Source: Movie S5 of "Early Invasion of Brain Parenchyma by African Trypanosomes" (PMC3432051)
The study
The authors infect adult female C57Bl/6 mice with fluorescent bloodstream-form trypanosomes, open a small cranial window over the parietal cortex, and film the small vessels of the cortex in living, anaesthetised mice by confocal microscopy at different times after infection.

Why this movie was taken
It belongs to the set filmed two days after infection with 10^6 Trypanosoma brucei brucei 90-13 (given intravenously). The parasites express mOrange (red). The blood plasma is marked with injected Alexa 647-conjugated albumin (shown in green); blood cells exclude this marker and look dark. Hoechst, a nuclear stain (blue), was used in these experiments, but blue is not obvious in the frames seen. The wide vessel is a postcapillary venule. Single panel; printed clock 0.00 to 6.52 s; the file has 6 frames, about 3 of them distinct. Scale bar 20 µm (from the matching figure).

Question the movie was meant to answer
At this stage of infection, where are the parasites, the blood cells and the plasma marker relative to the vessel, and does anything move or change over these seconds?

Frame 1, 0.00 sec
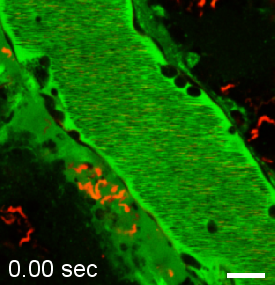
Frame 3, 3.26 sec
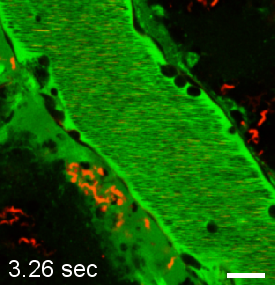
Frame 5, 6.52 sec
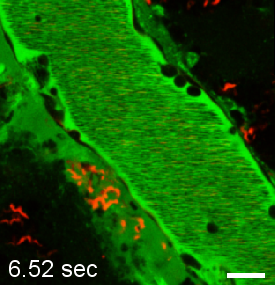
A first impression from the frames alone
A parasite-free band separates the crowded cuff parasites from those in albumin-poor tissue. Seen: the cluster lies inside the albumin cuff, reaching its outer albumin border. Beyond that border is a band roughly 20 µm wide with almost no resolved parasite, and then another group in albumin-poor tissue. In three frames no resolved body clearly straddles the border, although cuff parasites move by micrometres. Inference: the two groups may occupy separate compartments divided by a barrier such as pia, glia limitans or a meningeal layer, and may have arrived by different routes. The outer group need not have come through this cuff. Chance and a single optical plane are the plain alternatives.

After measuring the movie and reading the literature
Parasite gap beside a leaky brain vein
On one side of a leaky vein in an infected mouse brain, a roughly 20 micrometre strip of dark tissue holds no visible parasites, but on the other side parasites lie right against the border of the leaked plasma, so the gap by itself does not show a barrier.

What cannot be tested comes first. This movie has three distinct frames over 6.5 s, one plane and no label for the glia limitans or pia. It cannot count crossings, see neighbouring planes or name a border. Any cause given for the gap is inference.

What is seen: two days after infection, leaked albumin fills a broad cuff at the lower left of a venule, and a crowd of moving trypanosomes sits in it. Beyond the cuff is a strip of dark tissue with no parasite above background in 3 of 3 frames; the nearest lies 16-26 um from the border depending on how the border is drawn, 21-22 um at the middle setting. None straddles that border, although cuff parasites come within 3 um of it. The first reader's observation is confirmed for that side.

It is true of 1 of 2 sides of this vessel. On the right, with the same measure, 4 of 5, 3 of 5 and 2 of 3 bodies lie within 3 um of the border in the three frames, and one overlaps it in frame 5, by an amount that depends on threshold. In S4, the only one of four opened movies with a comparable fringe, one body gives signal on both sides of the fringe edge, though it may be leaving focus. So no general parasite-free band exists along albumin borders here. The right fringe is thinner and may be another kind of border, so this does not refute a barrier at lower left.

Is the gap chance? The tests disagree. Moved as one clump, the outer group lies as far away in 14-28% of placements in the 8 usable tests. Treated as two or three independent bodies, the probability is 0.003-0.065, which counts against chance, although that test is biased low because the real bodies touch the field edge. Chance placement of one clump is my preferred reading at about 55%; a retaining border gets about 25%. Even a border would not by itself empty a strip 20 um beyond it.

The compartments are not new. Figure 5B of the source marks the cluster as perivascular and other parasites as parenchymal, and the authors leave arrival with CSF open. They do not mark the lower-left outer group or mention the gap. Figures 6 and 7 show no comparable cuff. Rat electron microscopy placed dense parasites in the pia beside the glia limitans. What is left as new is one measured gap on one side of one vessel. I score it low; a volume movie of minutes with a labelled glia limitans would decide.

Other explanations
(1) The outer albumin edge is an anatomical border (glia limitans or pia) that holds the lower-left cuff parasites in: about 25%. For: sharp edge, crowd reaching to 1.6-2.6 um inside it, 0 of 3 frames with straddling, small independent-body probabilities. Against: a border explains confinement at the edge but not an empty strip 20 um beyond it; on the right, and for one body in S4, signal lies at or across the albumin edge. The right fringe is thin and may be a different border, so this is not a refutation.
(2) Outer group came by another route (CSF, meninges, another vessel): about 10% as the reason for the gap. Untested; no source vessel is seen, and the field ends there.
(3) Band filled in neighbouring planes: about 8%. Single-plane movie, cannot be run. No raised out-of-focus red in the band (mean 3.8-4.9) speaks against parasites just above or below.
(4) Artefact of imaging or decoding: about 2%. Persists across border thresholds and distinct frames.

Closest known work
Nearest: PMC3432051 (opened, source): same field; already reads the cuff group as perivascular and other parasites as parenchymal. Left as new: only the measured gap at lower left, on 1 of 2 sides.
PMC3320268 (passages opened): rat electron microscopy after more than 20 days; dense parasites between pial cells and in the dilated glia limitans, none in parenchyma outside vessels. Same border idea; different species, stage and method.
PMC3950183 (passages opened): rat; parasites in pia and Virchow-Robin space, glia limitans proposed as intact before inflammation.
PMC4400075 (passages opened): mouse two-photon; extravascular parasites essentially confined to the dura up to 40 days; only intravascular ones in superficial parenchyma. Different layer, and at odds with parenchymal labels here.
PMC5217973 and PMC4767601 (passages opened): later brain invasion; no gap.
PMC12504616 (abstract only): glia limitans as a barrier to mediators, beads and immune cells. PMC514592 (Masocha 2004): not in the open collection, not read.

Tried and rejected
First distance histogram: included the printed clock. Second distance map: text edge and other edges counted as border in places. Both replaced by checks. Rigid-clump test on the right side: uninformative, bodies already touch the border. S4: one body gives signal on both sides of the fringe edge in frames 7, 11 and 12 (up to 2.2 um outside), none above threshold at frame 13, a faint spot wholly outside at frame 14; its peak falls from 232 to 35 by frame 12, so it may be leaving focus and full crossing is not proven. My earlier confidence that chance suffices was too high; the independent-body test came out against it.

